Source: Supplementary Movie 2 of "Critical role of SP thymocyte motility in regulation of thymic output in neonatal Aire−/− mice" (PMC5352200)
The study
The authors ask how the loss of Aire, a transcription regulator of medullary thymic epithelial cells, affects the exit of T cells from the mouse thymus at different ages, and test the roles of CCR7 ligands and S1P1.

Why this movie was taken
It is one of a set comparing wild-type CD4 single-positive thymocytes placed on slices from Aire+/+ or Aire-/- thymus at 2 or 6 weeks, some with CCL19. This one is probably a 2-week-old Aire+/+ slice without CCL19. Green: CFSE-labelled thymocytes, loaded 3 h before imaging. Red: blood vessels (Dylight594-lectin). Two-photon imaging in the medulla; stacks taken every 20 s; no clock is printed. Single panel. Scale bar 80 µm.

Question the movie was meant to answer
How do CD4SP thymocytes move within the medulla of this slice, and how fast and how far?

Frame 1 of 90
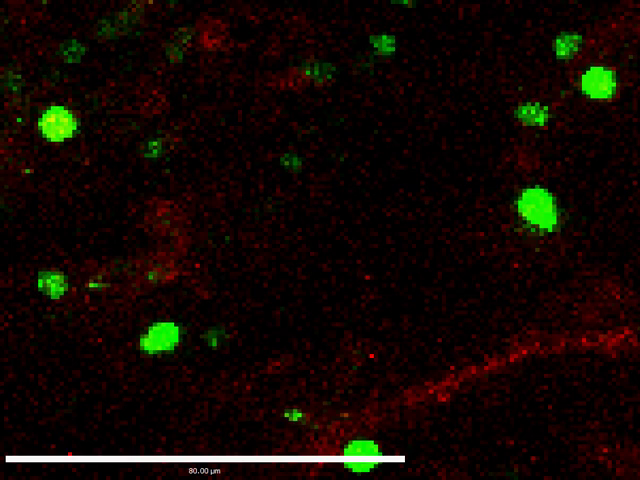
Mature CD4 single-positive thymocytes sit scattered in the thymic medulla, where they are probably scanning stromal cells, as such cells do before leaving for the blood. In other work, CCR7 keeps these cells moving fast (PMC10325719), and its ligand CCL21 rather than CCL19 draws thymocytes from cortex to medulla (PMC12717634). Medullary epithelial cells, some expressing Aire, and dendritic cells display self-antigens that test their receptors. Cells that pass raise S1P1 and exit through perivascular spaces, mainly at the corticomedullary junction (PMC6279407). Here wild-type thymocytes have been added to a slice, so differences in their motion between slices should reflect the stroma. The slice has no blood flow, so this reports migration within tissue rather than true export.

About a dozen or more CFSE-loaded cells are scattered singly through the medulla, with no obvious crowding at the lectin-labelled vessel, although one lies close to its end. Fainter lectin patches elsewhere are probably vessels crossing the imaged depth. The brightest cells are about 7 µm across, as expected for small thymocytes; dimmer ones probably lie deeper or carry less dye. Several are round, while two are oval, which may mean they are polarised for crawling. The epithelium and resident thymocytes carry no label, so the dark space between cells is probably packed tissue. A single frame cannot give speed or direction.

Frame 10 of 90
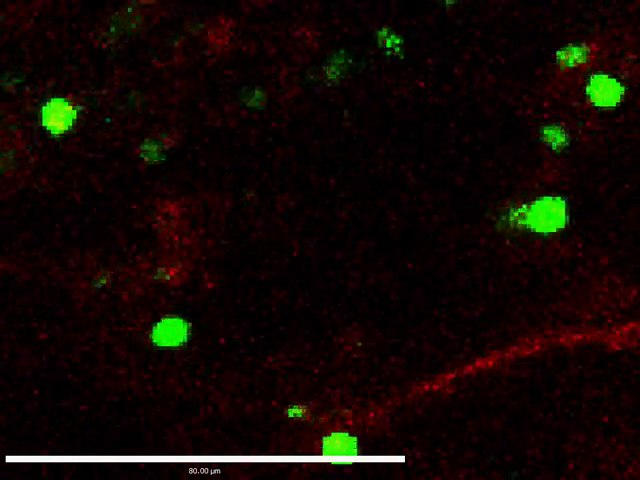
The thymocytes are behaving unequally: over these 3 min some crawl while others stay in place. The most active, a dim cell beside the round bright one, wanders almost 10 µm away and back, a path of roughly 30 µm (about 10 µm/min) that leaves it only 2-3 µm from its start. Another dim cell covers about 7 µm in 80 s, roughly 5-6 µm/min, to the opposite edge of the field, where it fades and leaves view. A third, near the first, stretches and lunges about 8 µm in 40 s, then rounds up and backs off almost 5 µm over the next minute. In other work, CCR7 sustains the speed of mature CD4 thymocytes (PMC10325719), and activated thymocytes slow and linger near the antigen-presenting cell they recognise (PMC6525199); the stroma is unlabelled, so the cause here is a guess.

Most bright cells shift only about 2 µm, but the one at the vessel's end starts late and moves about 5 µm without following the vessel. The large cell gains a dim, granular extension while barely advancing, possibly a trailing uropod or a weakly loaded neighbour overlapping it. The other oval cell has rounded up, so its earlier shape did not signal sustained crawling.

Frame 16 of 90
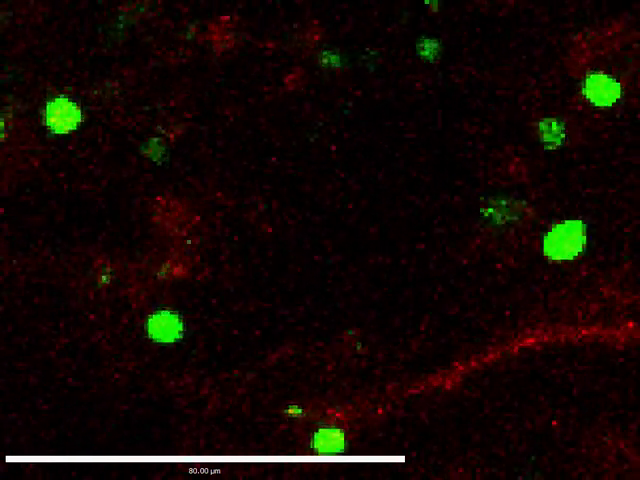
The crawling thymocytes probably wander as independent scouts, each with its own run and pause. The fastest, a dim cell beside the round bright one at the edge of the field, slides past that neighbour and leaves view, covering about 11 µm in 1 min while the neighbour stays put. Another dim cell travels about 8 µm in 100 s, then stops. A third stretches, ventures a few µm and returns almost to its start, so its path far exceeds its displacement, a pattern consistent with local scanning.

The large cell first holds its place, then puts out a blunt protrusion and moves off about 6 µm, ending nearer the vessel but still roughly 19 µm away. It leaves the granular body behind as a separate, cell-sized object, so the earlier "uropod" was more likely a weakly loaded neighbour; shed material is less likely.

Most other bright cells barely move. They may be held by stromal contacts, or may simply be less motile after labelling.

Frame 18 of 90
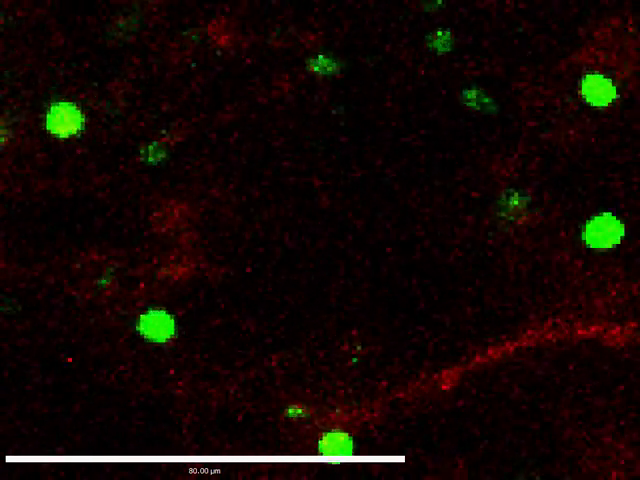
The large thymocyte by the vessel shows how abruptly these cells can switch between crawling and pausing. It covers about 7 µm in 20 s (over 20 µm/min), then only about 1 µm in the next 20 s. The run parallels the vessel, leaving a gap of about 20 µm, so it gives no sign of attraction to the vessel. Its pale granular neighbour stays behind and rounds up, supporting the view that it is a separate cell. The angular outline midway through the run is probably image clipping, since the neighbouring bright cell is cut along the same line.

The dim cell between the two bright ones disappears from its place as a similar one appears about 15 µm away and lengthens. One cell would need roughly 45 µm/min, so this is more likely two cells crossing the imaged depth. Other thymocytes shift only 0-3 µm, which fits brief, unsynchronised bursts driven by each cell's own actomyosin, although the trigger is not visible.

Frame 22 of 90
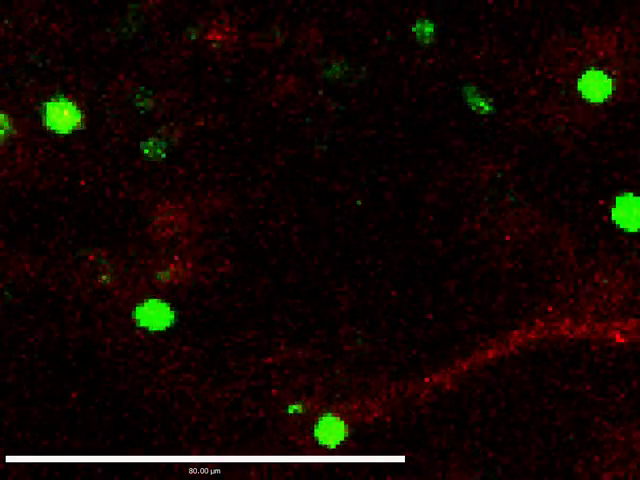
The large thymocyte resumes crawling and turns, probably by building a new actin-driven front. It first continues about 3 µm along its earlier course, then extends a blunt, pointed protrusion from the side facing away from the vessel. Over the next 40 s its body follows the protrusion and rounds up, ending slightly farther from the vessel. Averaging about 5 µm/min, it is slower than in its earlier burst. The turn gives no sign of attraction to the vessel, though it can't show what triggered it.

The granular neighbour stretches and then fades almost completely, most likely by moving out of the imaged depth. Another dim thymocyte rounds, re-elongates and shortens with little net travel, so shape change alone does not mean migration. A third moves about 4 µm in 80 s.

The remaining bright cells mostly shift 1-2 µm, partly through shared slice drift; the one at the vessel's end moves about 3 µm.

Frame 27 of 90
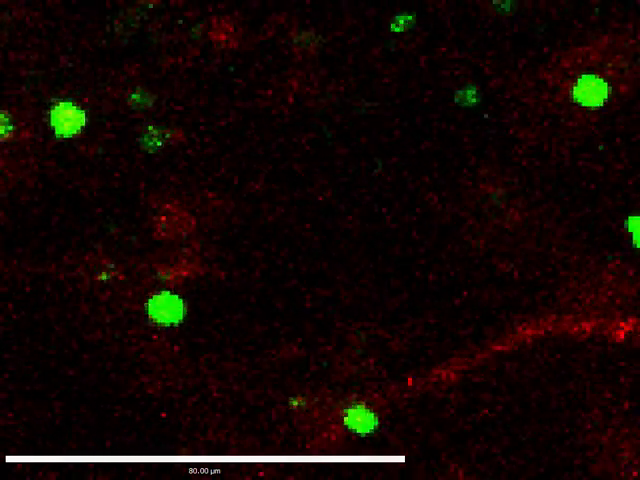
The thymocyte at the vessel's end probably begins by probing and then commits to a direction, as if one actin-driven front has won out over competing ones. For the first minute it steps back and forth by about 2-3 µm, becoming briefly irregular in outline, then it runs about 7-8 µm in 40 s (about 11 µm/min) past the tip of the vessel. Its path is roughly twice its net displacement of 6 µm. In projection it crosses the hazy lectin signal where the vessel ends, so it may be in the perivascular space or simply above or below it; nothing shows entry. A small dim body that had seemed to trail it stays behind, so it is probably a separate, weakly loaded cell or debris rather than its uropod.

The large thymocyte reverses its earlier retreat, shifting about 4 µm toward the vessel while sliding partly out of view, again as expected for undirected wandering.

The oval bright cell creeps about 2.5 µm and rounds up, while two others shift only about 1 µm. These movements differ in direction, so shared slice drift alone does not explain them.

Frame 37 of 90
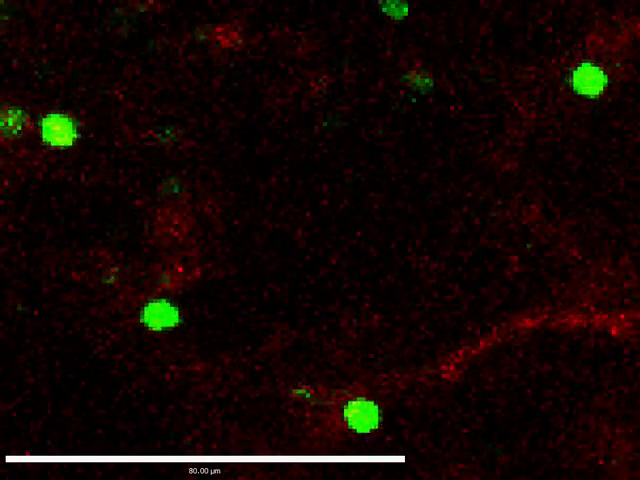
Some thymocytes are restless without getting anywhere, which fits repeated re-polarisation during local scanning. The one at the vessel's end first advances about 3 µm, backs up 4-5 µm over 40 s, hovers, then returns about as far. It travels about 16 µm in 200 s yet finishes about 1 µm from where it began, close to or overlapping the hazy lectin signal at the vessel's end but not visibly inside the vessel. Its small companion body stays put. A faint streak now seems to reach from it toward the cell, so a thin tether is possible, and my earlier view that they are separate is less certain.

A dim cell explores more widely: it runs about 6 µm in a minute, turns sharply, slows, then covers over 5 µm in the last 20 s (about 16 µm/min) while fading, probably heading out of the imaged depth. Its path is about 20 µm, its displacement about 10 µm.

The large thymocyte slides about 5 µm toward the vessel but leaves the field by about 10 min, before any visible contact. The round bright cell beside the dim one at the field's edge stays almost still, then shifts about 3 µm late.

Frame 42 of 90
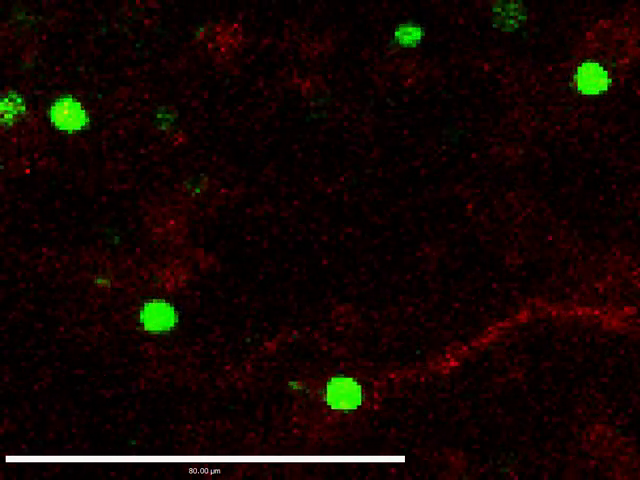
The thymocyte at the vessel's end shows that local reversals can give way to a short directed run, probably when one actin-driven front becomes stable. For the first minute it steps back and forth by 2-3 µm, then advances about 5 µm in 40 s (about 8 µm/min). Its path is about 12 µm and its displacement about 6 µm. It ends nearly in line with the vessel's faint lectin-labelled tip, but one close approach does not show attraction or entry. The small companion body holds its place, with a faint tail still pointing toward the cell, so a thin tether remains possible but unproven.

Elsewhere, bursts are brief and unsynchronised. The round bright thymocyte jumps nearly 4 µm in 20 s, undoing the shift it had just made, and then halts almost where it had been resting before. The excursion shows that a cell which looks parked can still move, and perhaps that something holds it to one spot. Another entering the field advances about 5 µm, then mostly lingers and rounds up. A dim cell fades, probably by leaving the imaged depth, while another comes into view. The other two bright cells barely move, so slice drift does not explain these runs.

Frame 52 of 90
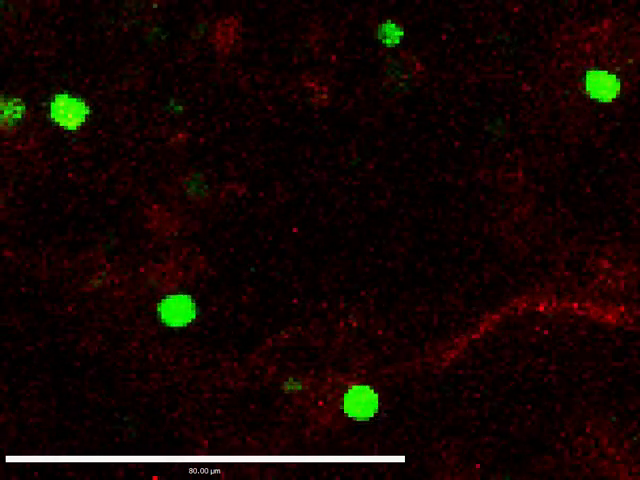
The thymocyte at the vessel's end keeps changing course, which again fits a cell that repeatedly rebuilds its actin-driven front. It first backs off about 4 µm, turns and runs roughly 8 µm in a minute, then steps back almost 3 µm and slows before a last 2 µm shift. Over 200 s its path is about 19 µm (near 6 µm/min), but its displacement is only about 4 µm. Its course skirts the faint lectin-labelled tip with no sign of entry, so its earlier alignment with the vessel was probably incidental. The small companion body stays put as the cell moves from about 10 to 14 µm away, and its elongation no longer points at the cell, which weakens the tether idea.

A neighbouring bright thymocyte is a slow mover: after hesitating, it creeps nearly 4 µm, mostly in one direction and still round. A dimmer cell elongates, doubles back, then rounds up and shifts about 3 µm. The bright cell beside the dim one at the field's edge stays nearly still, so these are individual movements rather than slice drift.

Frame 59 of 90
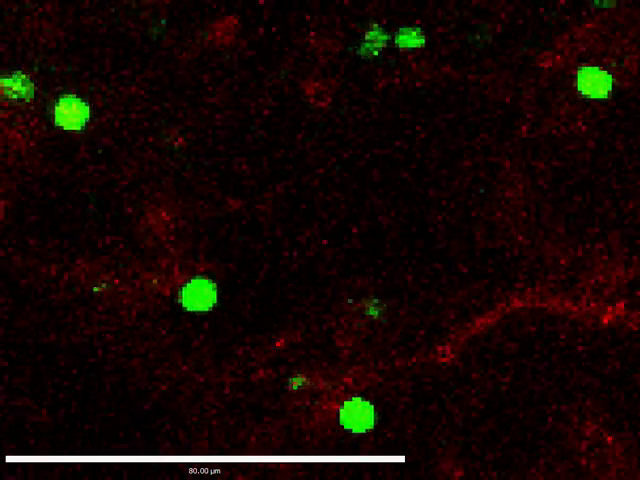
The medullary thymocytes now contrast persistence with speed, which suggests that how long a cell keeps its front stable shapes its exploration as much as how fast it crawls. The slow mover glides about 5 µm in 140 s, only 2-3 µm/min, but its path is nearly straight and it stays round, so a round outline does not mean a stalled cell. The vessel-end thymocyte travels about 12 µm, roughly twice as fast, yet turns twice and ends under 3 µm from its start, no closer to the lectin-labelled vessel. Its small companion body stays put throughout, further weakening the tether idea.

A dim thymocyte brightens as it enters the imaged depth, elongates and crawls about 8 µm in 80 s, ending beside a brighter thymocyte. That neighbour turns back about 5 µm in 40 s at the same time, so both close the gap; the encounter may be chance, and a shared stromal attraction is possible but not visible. Nearer the vessel, another dim cell comes into view and moves about 6 µm in its first minute, partly toward the vessel. The cell at the field's edge waits, then shifts about 3 µm in the last 20 s, while the bright cell beside it barely moves.

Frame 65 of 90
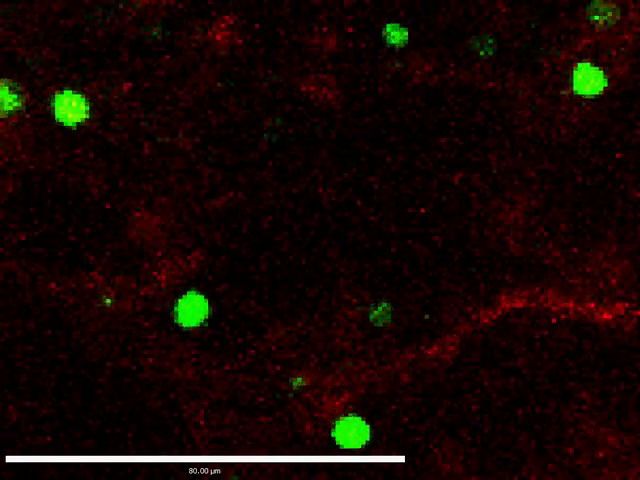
The slow thymocyte now shows that persistence is temporary: it moves nearly 2 µm one way, then turns and covers almost 5 µm in 40 s before halting. Staying round throughout, it probably lets one front weaken and builds another. Its path is about 8 µm and its displacement about 3 µm.

The paired thymocytes part. The dim granular one crawls about 5 µm away in 40 s, then vanishes, having left the field or the imaged depth; its neighbour shifts about 3 µm, briefly elongates and settles. Such a short encounter favours chance over stable adhesion.

The vessel-end thymocyte zigzags about 10 µm for a net 3.5 µm, while its companion body stays put. Hazy lectin signal continues past the vessel's apparent end to beside the companion body, as it did earlier, so that "end" is probably where the vessel dips out of the imaged depth. The cell, which had overlapped this haze before, now lies several µm clear of it, again without sign of entry. The dim thymocyte that had come into view on the other side of the vessel moves a few µm nearer, then hovers.

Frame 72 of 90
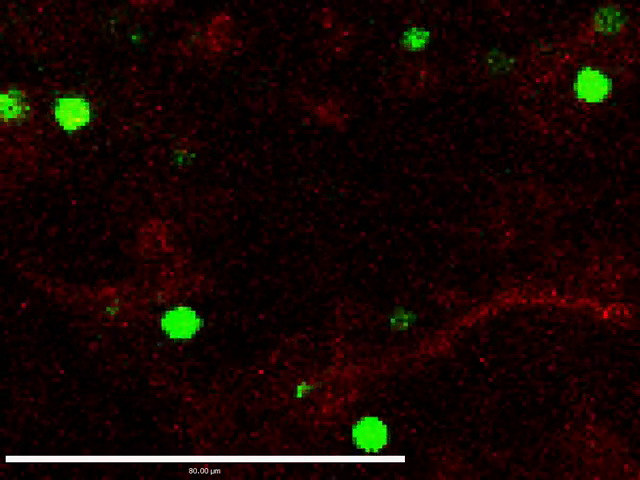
The thymocytes go on alternating short advances with pauses, so a cell that seems settled still has the machinery to crawl. The slow mover shifts about 2 µm one way, then turns and covers roughly 5 µm in 100 s (about 3 µm/min) before stopping. It stays nearly round and ends under 4 µm from its start, so another reversal has cancelled much of its travel.

The vessel-end cell makes its main move, about 3 µm in 40 s, early and then creeps, drawing away from its small companion body.

Two dimmer thymocytes instead mostly hover before advancing 4-5 µm in the last 40 s. One approaches the lectin-labelled vessel but remains several µm short, too little to show attraction. Another dim cell appears and stays within about 2 µm, its brightness rising and falling, as expected if it sits near the limit of the imaged depth.

Two bright cells shift only about 1 µm in similar directions, consistent with slight slice drift, which cannot explain the larger, unsynchronised runs.

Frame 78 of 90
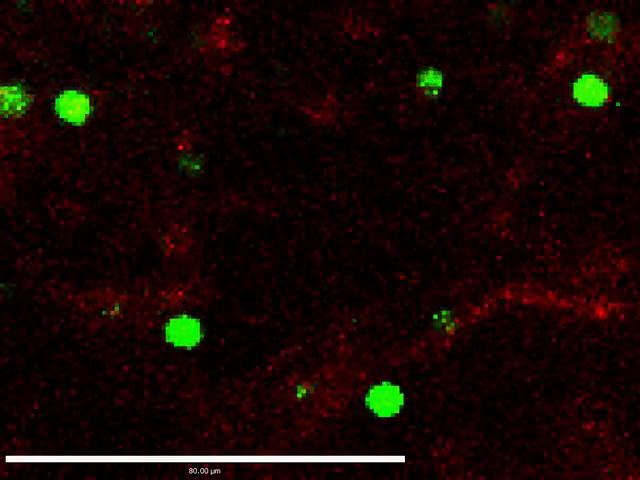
The vessel's surroundings are clearly accessible to crawling thymocytes, though approach is not evidence of exit. The dim cell that had stopped short of the lectin-labelled vessel hovers for about 80 s, then runs 6-7 µm in 40 s (about 10 µm/min) and now overlaps the vessel's edge. It may have reached the perivascular space, but it could also lie above or below the vessel, and one contact does not show attraction or entry.

The vessel-end thymocyte also moves closer. It advances, backs up about 1.5 µm, then resumes in steps of 2-4 µm, netting about 7.5 µm from a path of about 13 µm and stopping short of the faint lectin signal. Its small companion body stays put, so the two are probably independent.

Another thymocyte, away from the vessel, does much the same: it crawls, pauses for some 20-40 s, then turns and moves about 6 µm in 40 s. Nearness to the vessel is therefore not needed for such bursts. The slow mover creeps about 2 µm, and two other bright cells stay nearly still.

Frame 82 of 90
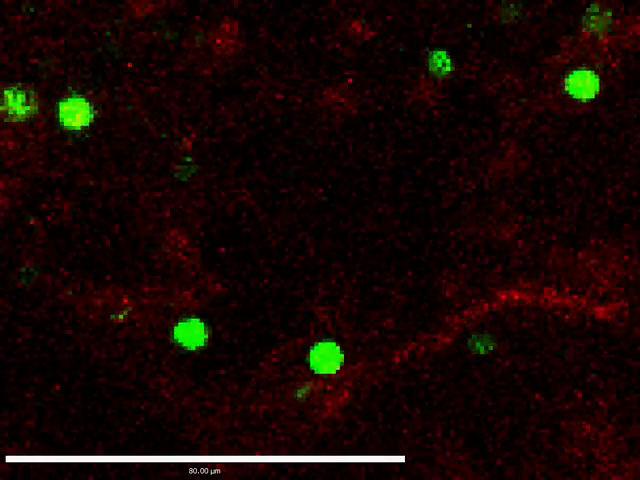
The dim thymocyte that touched the vessel keeps crawling instead of settling, so this contact was brief and gives no sign of exit. It moves about 5 µm in 20 s, then slows, and ends roughly 6 µm clear of the lectin signal on the opposite side. It probably passed over or under the vessel.

The bright vessel-end thymocyte disappears as another appears about 15 µm away, smaller and with a side lobe, then fills out and rounds up. One cell would need about 46 µm/min, exceptionally fast for a thymocyte, so two cells crossing the imaged depth are at least as likely, though a burst cannot be excluded. The cell now there moves 4-5 µm toward the small companion body in 20 s, then steps back nearly 3 µm and all but stops, about 8 µm from the body, which has not moved.

Away from the vessel, another thymocyte advances about 4 µm, mostly in the first 40 s. The slow mover and the other bright cells creep only 1-2 µm, so slice drift explains neither larger shift.

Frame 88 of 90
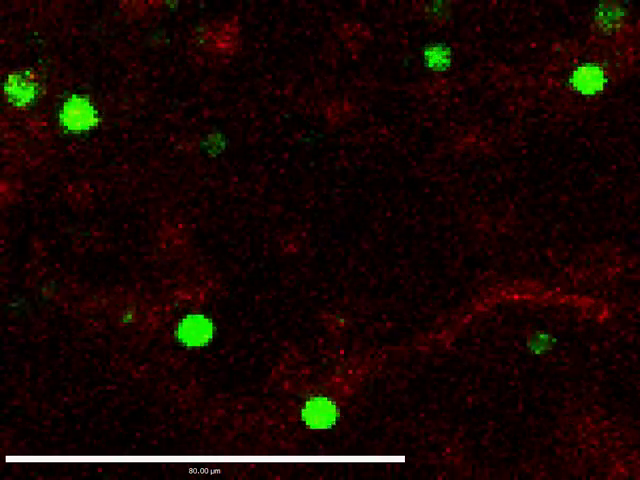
The thymocyte near the vessel's faint end breaks out of its hovering, probably because one actin-driven front has become dominant. It hesitates, shifts about 2 µm, bursts about 7 µm in 20 s (over 20 µm/min), pauses, then adds some 3 µm. Its path is about 13 µm and its displacement about 11 µm, unusually direct for a bright cell in this movie. In projection the burst carries it onto the hazy lectin signal where the vessel ends, and the last steps take it toward the margin of that signal. It could be in the perivascular space, or above or below it; entry is not shown. The burst also brings it against the small companion body, which is then lost from view. The body may be hidden, pushed aside or carried along.

The dim thymocyte that crossed the vessel covers about 12 µm in 2 min, in steps with a short stall. It travels beside the vessel but drifts slightly away, so perivascular guidance is possible though unproven, and nothing indicates exit.

Away from the vessel, another thymocyte stretches and lunges about 4 µm, then returns almost to its start: local probing. The slow mover and two other bright cells shift under 2 µm.

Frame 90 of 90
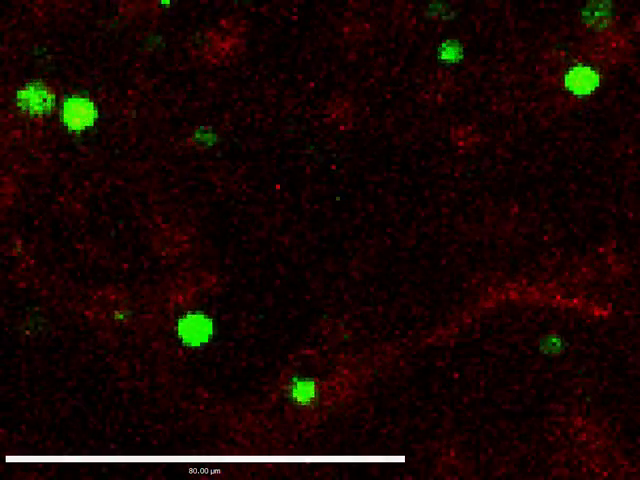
The thymocyte near the vessel's faint end abandons its last run and turns back, probably by letting its old actin-driven front weaken and building another. It moves about 3 µm back over the hazy lectin signal, then almost 4 µm at an angle off its side, near 10 µm/min overall. It also shrinks from about 7 to 5 µm across and shows a small lobe, most likely because it is slipping out of the imaged depth. It now lies almost exactly where the companion body used to be, so the body could be hidden beneath it, form the lobe, or have been displaced; its fate remains unknown.

A granular thymocyte moves nearly 4 µm up to a stationary bright neighbour and stops almost touching it; a brief encounter needs no adhesion. The slow mover stays still, while the dim cell beside the vessel adds only 2 µm.

Over these 30 min, the movie shows brief bursts of up to about 20 µm/min, with pauses and reversals that limit displacement in most cells. No cell visibly enters the vessel. Aire's contribution cannot be read here: the companion file supplied as the 2-week Aire-/- slice shows part of this same recording.

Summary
Mature CD4 thymocytes crawl through the medulla, probably by repeatedly building and dismantling actin-driven fronts. In other work, CCR7 sustains this motility (PMC10325719) and antigen recognition slows it (PMC6525199), but neither is visible here. From the start the cells behaved unequally: in the first 3 min one dim cell wandered almost 10 µm away and back while bright cells hardly moved. The large thymocyte turned from near standstill to over 20 µm/min at about 5 min, then paused, and by 7 min had turned away from the vessel before leaving the field by about 10 min. The vessel-end thymocyte advanced and reversed repeatedly, often overlapping the hazy lectin signal at the vessel's end; at about 23.7 min it was only 4-5 µm from its starting position. A dim thymocyte came into view at about 18 min, overlapped the vessel between about 25 and 27 min, emerged on its other side and kept going. At about 26 min one bright cell vanished as another appeared nearby, so identity near the vessel's end is uncertain afterward. That later cell ran about 11 µm by 29 min, then turned back. Two bright thymocytes barely moved. No cell visibly entered the vessel.

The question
The movie answers this partly. Thymocytes move by unsynchronised bursts, pauses and turns. Runs are commonly 5-11 µm/min, briefly exceeding 20 (frames 16-18 and 82-88). Paths average about 5.4 µm/min for the vessel-end cell (frames 1-78), 5.7 for the dim cell that crosses the vessel (frames 56-90), 2 for the slow mover and 1-2 for the two stillest bright cells. Runs usually cover 4-11 µm and reversals limit net travel, but not in every cell: the crossing cell nets about 42 µm in 11 min. Over 30 min, the two least motile bright cells shift about 3-5 µm and the slow mover about 7 µm. None of these values is drift-corrected, and the vessel itself shifts 5-10 µm as the tissue deforms. Fast cells leaving the field or depth bias the values downward. A population average needs tracking in the full stacks. The genotype comparison cannot be made from the two 2-week files as supplied: the one labelled Aire-/- and this one, labelled Aire+/+, show overlapping fields of the same recording, and the pictures do not say which label is right.

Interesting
1. Two of the brightest thymocytes hardly move, while neighbours crawl. They could be held by antigen-presenting cells, or impaired by labelling or slicing. One jumps over 3 µm aside around frame 37 and returns to its place within a minute, so it is not simply inert. Both also give signal in the lectin channel, possibly spill-over from very bright CFSE or lectin bound to a damaged cell. The difference in motility is clear; the cause is not, since other bright cells move well. Labelled dendritic cells, calcium reporters, a death dye and a second cell dye would distinguish these.

2. The vessel-end thymocyte travels far but stays local. By frame 72 it has covered about 120 µm, yet relative to the small companion body it is within about 1 µm of its starting place. This suggests a confined niche or random turning. Confidence is moderate for confinement and low for a niche. Drift-corrected 3D tracks, compared with simulated random walks, and CCR7 blockade would test this.

3. The small companion body, stationary over short intervals, shifts about 5 µm by frame 72, in roughly the same direction as the vessel and its hazy end. It may be a cell fragment lodged in slowly deforming tissue, then hidden, displaced or taken up when a thymocyte reaches it around frame 85. Confidence is moderate for passive movement and low for its identity. Landmark registration, death dyes and macrophage labelling would help.

